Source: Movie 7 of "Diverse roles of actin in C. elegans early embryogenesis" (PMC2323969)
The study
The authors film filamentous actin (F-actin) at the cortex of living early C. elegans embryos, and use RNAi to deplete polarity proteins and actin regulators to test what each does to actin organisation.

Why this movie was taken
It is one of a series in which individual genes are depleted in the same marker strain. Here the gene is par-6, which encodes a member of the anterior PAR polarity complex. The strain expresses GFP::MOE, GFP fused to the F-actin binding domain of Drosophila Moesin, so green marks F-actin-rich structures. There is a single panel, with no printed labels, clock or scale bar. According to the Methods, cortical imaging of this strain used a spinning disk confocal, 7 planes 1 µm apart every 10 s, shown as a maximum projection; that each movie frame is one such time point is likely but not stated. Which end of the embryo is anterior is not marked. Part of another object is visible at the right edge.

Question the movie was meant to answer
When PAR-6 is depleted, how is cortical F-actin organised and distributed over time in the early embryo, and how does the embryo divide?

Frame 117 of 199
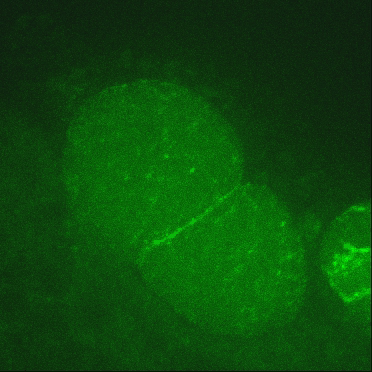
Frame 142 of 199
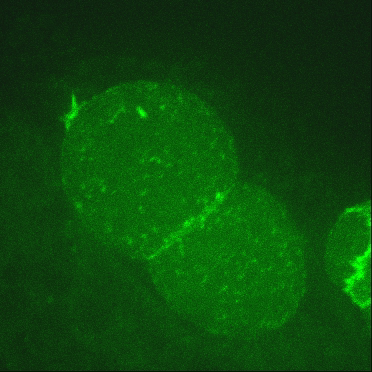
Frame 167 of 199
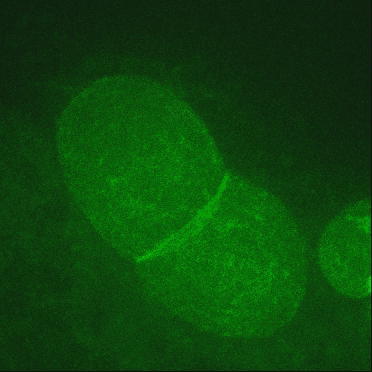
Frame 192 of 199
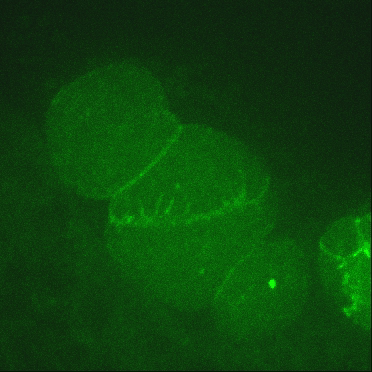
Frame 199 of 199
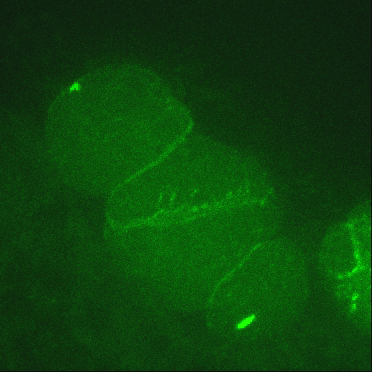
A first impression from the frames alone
The two-cell contact swings while the daughters divide, giving a skewed, zigzag row. By eye, the older contact lies roughly perpendicular to the long axis until about frame 167. It tilts by around 25-30 degrees between 170 and 176 and stays tilted to 199. The two new borders keep roughly the original angle, so whole-embryo rotation explains this poorly. The inner cells bulge to opposite flanks, so the row zigzags. Notes record bowing, bending and widening of contacts, but not this rotation. Chiral cortical flow is known in dividing early C. elegans blastomeres, so a skew from rotating or sliding cells is possible. Steric packing of four cells in a fixed eggshell is the simpler explanation. The flow itself is not visible here.

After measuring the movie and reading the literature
Middle cell border tilts as crowded cells divide
In the one filmed worm embryo depleted of the polarity protein PAR-6, the border between the first two cells really does tilt by about 33 degrees as both cells divide end to end, probably because the row runs out of length and its cells slip sideways, though that cause was not tested.

Three tests that the explanation needs could not be run: 3D reconstruction, following the spindles, and removing the eggshell. There is also only one par-6(RNAi) embryo. The tilt is seen; its cause is inferred.

When PAR-6 is depleted, both cells of this embryo divide roughly end to end. The border between the two original cells then swings. Traced along its actin, it lies at 43.4±0.7° before division and 10.5±1.1° from frame 178. Shifting the hand-placed seeds adds 3-6° of uncertainty per frame without removing the change. A search using no seeds, which recovered known rotations, gives 39-42° in 14 of 14 earlier frames and 18° or less in 18 of 18 late frames. The net tilt is thus about 33°. How fast it happens is less certain: the methods disagree during the swing, when the contact is dim and bowed, and a first seed-free version failed there. The embryo's long axis stays put, so it did not turn in the image plane. A contribution from a curved, out-of-plane border remains possible.

The embryo lengthens by about 8% between frames 163 and 171, then stops. Its upper-left pole stops at the place it occupied in 6 of 6 sampled early frames, before the embryo rounded up and withdrew. That suggests a fixed wall, probably the shell, which is not labelled. Most of the tilt follows, although about 7° comes earlier, and the inner cells end on opposite flanks. Packing is the best account, at about 75%; the earlier cleavage of one cell may help.

None of the 4 other movies has this division geometry, so none is a repeat. The old contact swings about 45° in cdc-42(RNAi) and about 10° in par-2(RNAi). Wild type and par-1(RNAi) were judged only by eye.

The chiral-flow idea is unlikely: a later study found no counter-rotating flow in these divisions after par-6(RNAi) (PMC7394549). My own flow measurement failed, so it does not count.

The nearest known result, PMC5769634, shows that par-3(RNAi) embryos dividing along the axis tend to form rows above an aspect ratio of 1.6 and other arrangements below it. This cell mass is about 1.8. That supports a row but does not itself predict a tilt.

The source paper does not report the tilt. I opened Figures 1-4 and Additional File 2; the par-6 panels end at the first division. What is left as new is the angle of one contact over time in one embryo, a modest case of a known kind.

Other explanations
1. Unequal timing or an off-axis division, with the upper-left cell cleaving a few frames earlier and pushing the contact (about 13% as the main cause; compatible with packing as a trigger). For: bowing and about 7° of tilt precede the plateau. Against: most of the tilt follows. Spindle axes are not visible.
2. Chiral counter-rotating cortical flow (about 7%). Against: PMC7394549 found none in par-6(RNAi) second-round divisions (0.07±0.71 and -0.85±1.13 µm/min). It also shows skew accompanying flow where flow exists. My flow measurement failed: peak correlations mostly 0.1-0.4 (near-inner block 0.30-0.81, which includes the contact), although it recovered a synthetic shift. It neither shows nor excludes flow.
3. Projected curved or out-of-plane interface as the sole cause (about 5%). For: bow of 20-28 px, one-sided comb-like actin, 7 planes only. Against: the middle of the contact and, by eye, the outline notches move too. Not excluded.
4. In-plane whole-embryo rotation: excluded.

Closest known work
Nearest: PMC5769634 (opened, passages). Same: cells dividing along the axis in a polarity-depleted embryo, with arrangement set by eggshell proportions. Differs: par-3, final arrangement classes, no contact angle over time. PMC7394549 (opened, passages). Same genotype and stage; measures flow and spindle skew, and states spindle elongation under eggshell constraint as an alternative cause of skew. Differs: no contact-angle course in the passages read; its par-6 skew values are in Figure 3D, which I did not see. PMC9148568 (opened, passages): eggshell contour and empty space affect arrangement; no par-6. Left as new: only the time course of one contact in one par-6(RNAi) embryo.

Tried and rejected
In-plane rotation of the whole embryo (rejected). Repeated or spliced frames (none). Flow by block correlation (failed on real data). First seed-free angle search (too noisy during the swing; replaced by a controlled version). Exact timing of '25° in four frames' from my first report (withdrawn as method-dependent). Counting wild type and par-1 as repeats (withdrawn: by eye, different geometry). Searches found no closer report.

